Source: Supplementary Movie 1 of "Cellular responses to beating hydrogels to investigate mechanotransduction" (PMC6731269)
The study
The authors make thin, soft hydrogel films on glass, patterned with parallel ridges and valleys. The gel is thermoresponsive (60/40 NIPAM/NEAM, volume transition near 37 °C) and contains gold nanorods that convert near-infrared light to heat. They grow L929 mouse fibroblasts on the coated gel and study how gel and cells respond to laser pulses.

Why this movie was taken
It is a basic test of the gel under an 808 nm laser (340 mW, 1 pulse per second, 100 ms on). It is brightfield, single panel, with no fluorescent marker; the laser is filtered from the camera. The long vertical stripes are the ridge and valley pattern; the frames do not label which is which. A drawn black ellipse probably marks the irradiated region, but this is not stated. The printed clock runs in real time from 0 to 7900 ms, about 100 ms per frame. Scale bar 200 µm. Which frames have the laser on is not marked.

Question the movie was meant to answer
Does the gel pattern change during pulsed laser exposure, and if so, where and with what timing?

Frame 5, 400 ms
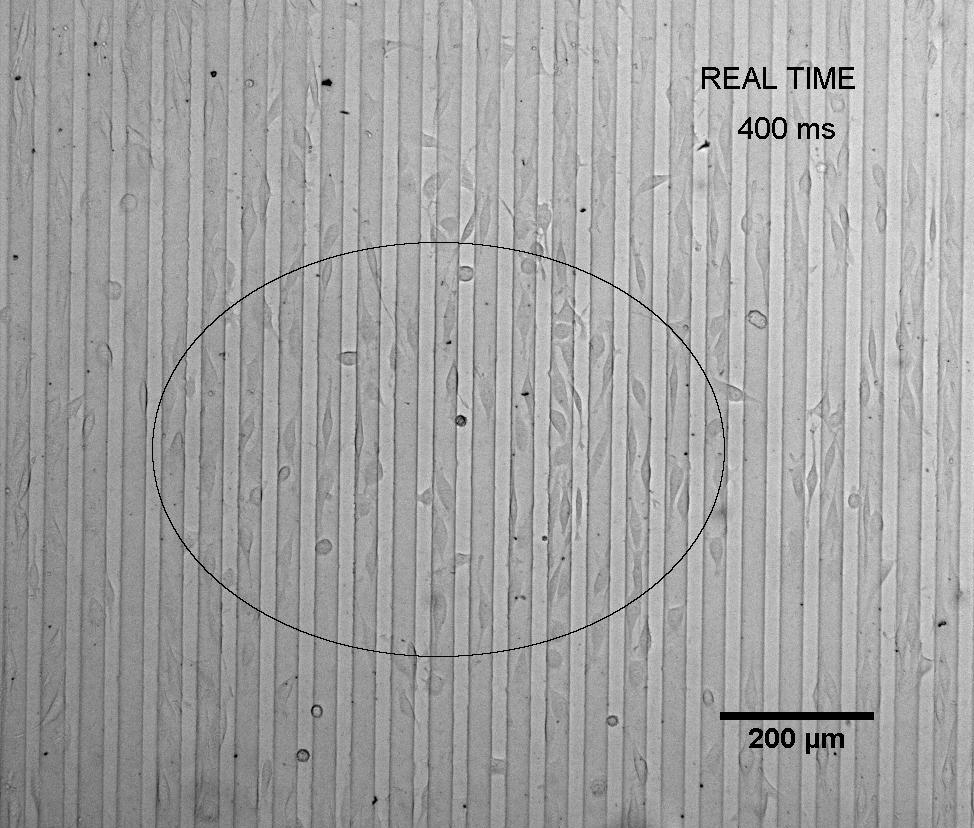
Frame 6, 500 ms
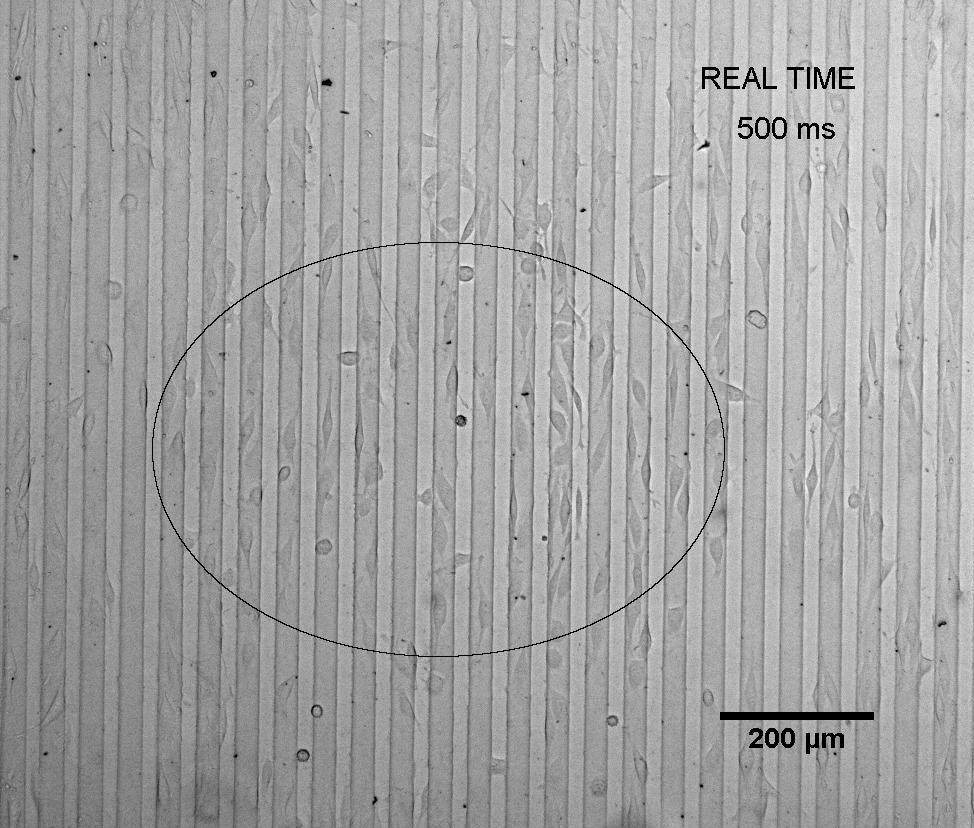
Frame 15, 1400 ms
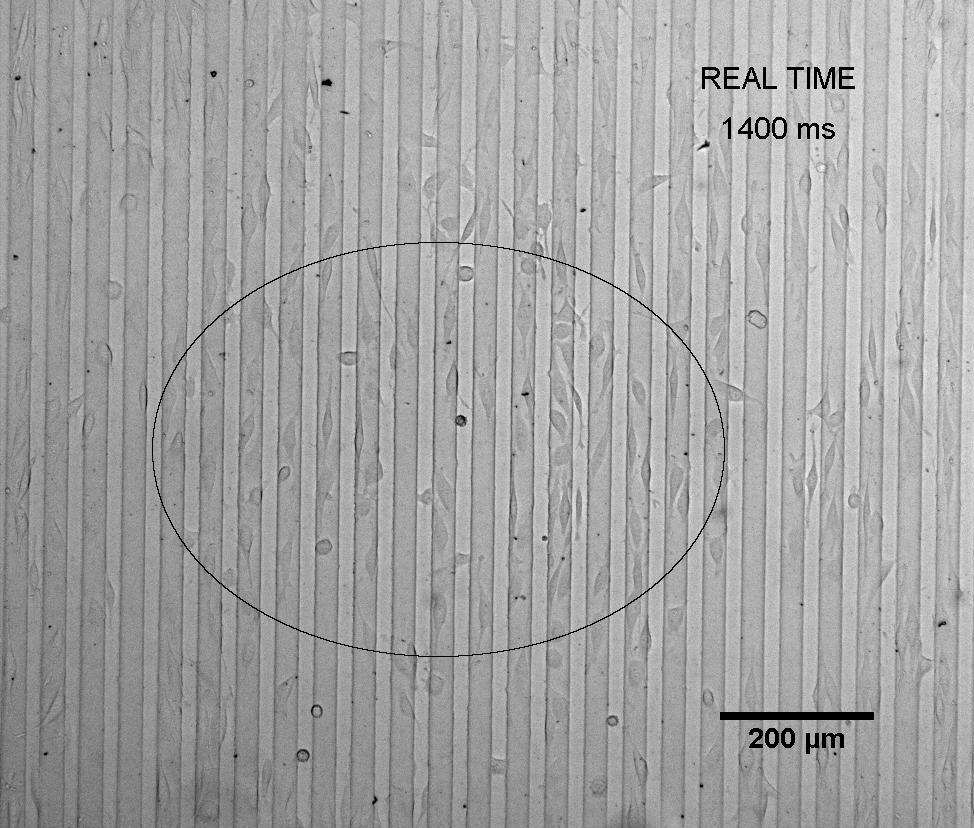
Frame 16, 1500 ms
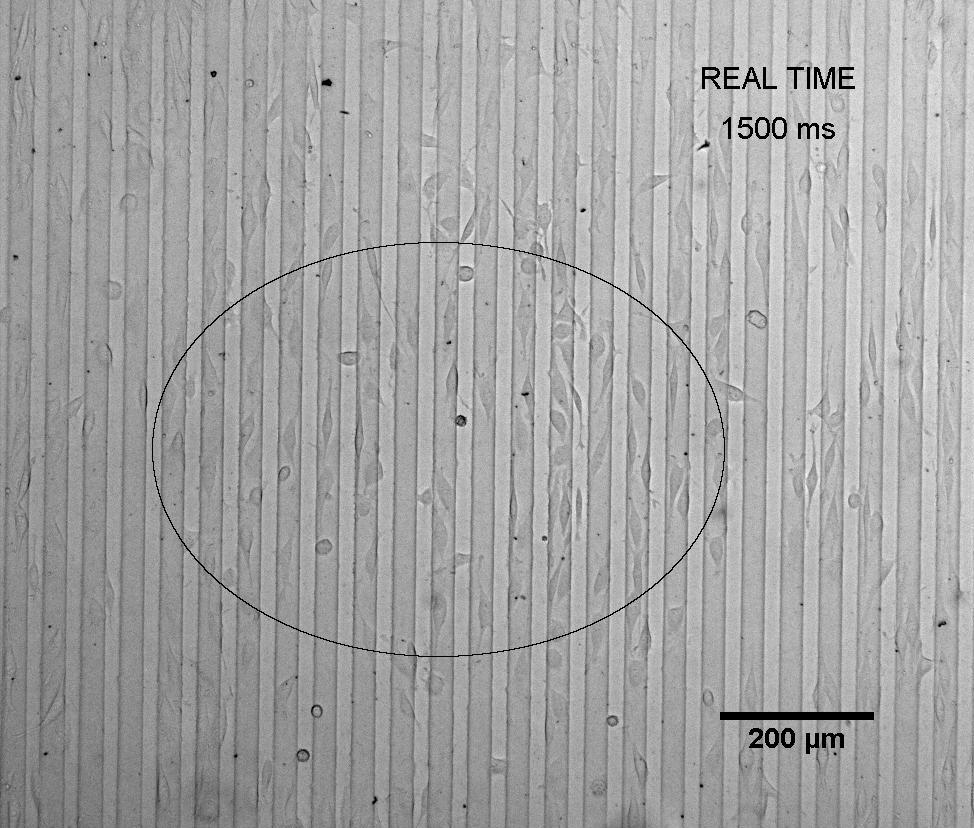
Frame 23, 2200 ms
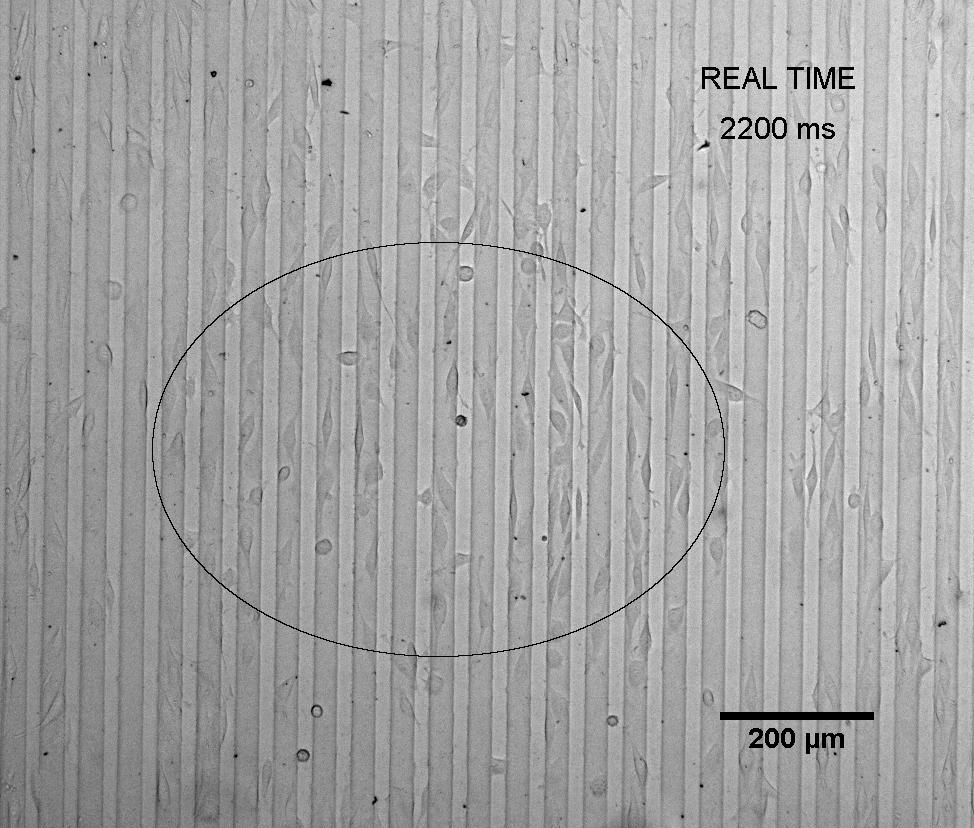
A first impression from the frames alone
The gel pattern gives eight one-second, reversible responses confined mainly to its sloping walls. Seen: borders become dark and crisp at 400 ms and every second until 7400 ms, then soften to nearly the same level. Band interiors, flat fibroblasts and a dark round cell change little, and stripe spacing stays constant. Known: this gel should expel water and shrink above about 37 °C, and a film bonded to glass is held laterally. Inference: the ridges probably change height, wall steepness or gel density with little sideways motion, so attached cells may feel mainly vertical or wall-localised strain. A change in refractive index between gel and warm water would also act at the walls, so shrinkage is not proven.

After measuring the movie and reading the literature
Laser pulses briefly sharpen the gel's ridge walls
Each one-second laser pulse briefly darkens and sharpens the ridge borders, which relax within about a second; this is the gel "beat" the paper already reports as sideways ridge shrinkage, although the movies disagree on how far the walls really move.

What cannot be tested comes first: there is no height map, bead marker or control-gel movie, so these pixels cannot fully separate gel shrinkage from an optical change at the walls.

The response itself is real. On 8 of 8 pulses, peaking at frames 5, 15 ... 75, the stripe borders darken and sharpen within one 100 ms frame and relax almost to the starting level before the next pulse. About a third of the excess contrast is left after 200 ms and 12% after 400 ms. Walls change by about 7 grey levels, band interiors by 2, against repeat noise near 1. Debris and cell features away from walls barely change contrast, and brightness does not rise, so whole-field defocus and leaked laser light are unlikely.

Two details need correcting. The response does not stop at the ellipse: about 17% of central trough darkening remains 200-260 um beyond the rim. The ellipse (about 0.74 by 0.54 mm) is smaller than the stated 1.9 by 0.83 mm laser footprint, so this need not mean that non-irradiated gel moves. And although spacing is constant, apparent band width is not: in this movie 14 of 14 clean walls shift toward the bright band by 0.4-0.8 um, and the 80%-level width falls from about 31 to 27 um on 8 of 8 pulses.

The other movies count against reading this simply as sideways motion. Sharpening repeats in Movie 2 (8 of 8 pulses) and Movie 3 (4 of 4), but there the lines thin from both sides: only 1 of 12 and 0 of 6 walls have both flanks moving the same way. At the 80% level Movie 2 narrows by 1.2-1.6 um, where the paper cites about 4.3 um; Movie 3 narrows by 1.5-1.6 um, close to the paper's 1.6 um. In Movie 1 the amount itself runs from 1.3 to 3.7 um with edge level.

The source paper reports the effect: Fig. 1h plots ridge width against time with pulses near 400 and 1400 ms, the supplement gives ~31.7 to 27.4 um, and the text calls ridge change mainly lateral. Its height ratio comes from equilibrium heating, where the base also thins. The 100% NEAM control heats equally, but the figure shows no wall trace for it. So the first reader's "little sideways motion" conflicts with the paper's wording and Movie 1, yet fits Movies 2 and 3; "mainly vertical strain" is untested. The nearest independent work tracked beads in another nanorod gel and found both in-plane and depth contraction; pNIPAAm collapse also changes refractive index.

Verdict: a real effect and the paper's own central calibration. What remains is a caution about how the stroke was measured.

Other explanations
1) Height, steepness or density change with little sideways motion (first reader): about 0.4. For: no consistent net wall shift in Movies 2 and 3; equilibrium base thickness falls from about 41 to 34 um between 37 and 39 C. Against: 14 of 14 Movie 1 walls shift; the paper states lateral change dominates, dh/dw ~0.3, but from equilibrium heating. "Mainly vertical strain on cells" is untested.
2) Refractive-index change at the walls without shape change: about 0.15 as main cause, likelier as contributor. For: line thinning, threshold dependence; pNIPAAm collapse changes index. Against: Movie 1 net shift; collapse itself would also change shape. The decisive control, a heated 100% NEAM gel, is shown only as a schematic and heat traces (Fig. 2b,e,h).
3) Whole-field defocus or stage jolt: <0.05. Signal falls off radially and 80 off-wall objects barely change contrast. Local focus shift from gel thinning is not excluded and could contribute to the difference between movies.
4) Laser leak, exposure or splice: <0.02; central brightness falls by about 2 levels rather than rising, and each response decays over several frames.

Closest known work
PMC6731269 (source; opened): same phenomenon, timing and reversibility, plotted in Fig. 1h; differs from the first reader by calling it mainly lateral.
PMC10498418 (opened, passages): NIR-pulsed nanorod/thermoresponsive-shell particles in gelatin gel; beads and z-stacks show contraction in XY and Z in tens to hundreds of ms, up to 5 um. This is the kind of test requested here, in an unridged gel of other chemistry.
PMC9059119 (opened, passages): plasmonically heated pNIPAAm film, millisecond collapse read through refractive-index change; no ridges or cells.
PMC13100152 and PMC10625123 (search openings only): light-shaped gel films by other chemistry.
Left as new: only the caution that apparent stroke depends on edge level and movie.

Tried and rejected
Trough-to-trough width by band parity: rejected, a cell counted as an edge flips parity half way. First Movie 2 width run: only one band pair found and it was wrong; pairs set by hand afterwards. Optical flow in Movie 2: too noisy. My first draft took opposing wall shifts as evidence for real narrowing in general; the wall-by-wall test in Movies 2 and 3 did not support that, so the claim is now limited to Movie 1. Debris x-shifts exceed null but direction relative to ridges was not analysed, so no cell-strain claim is made.

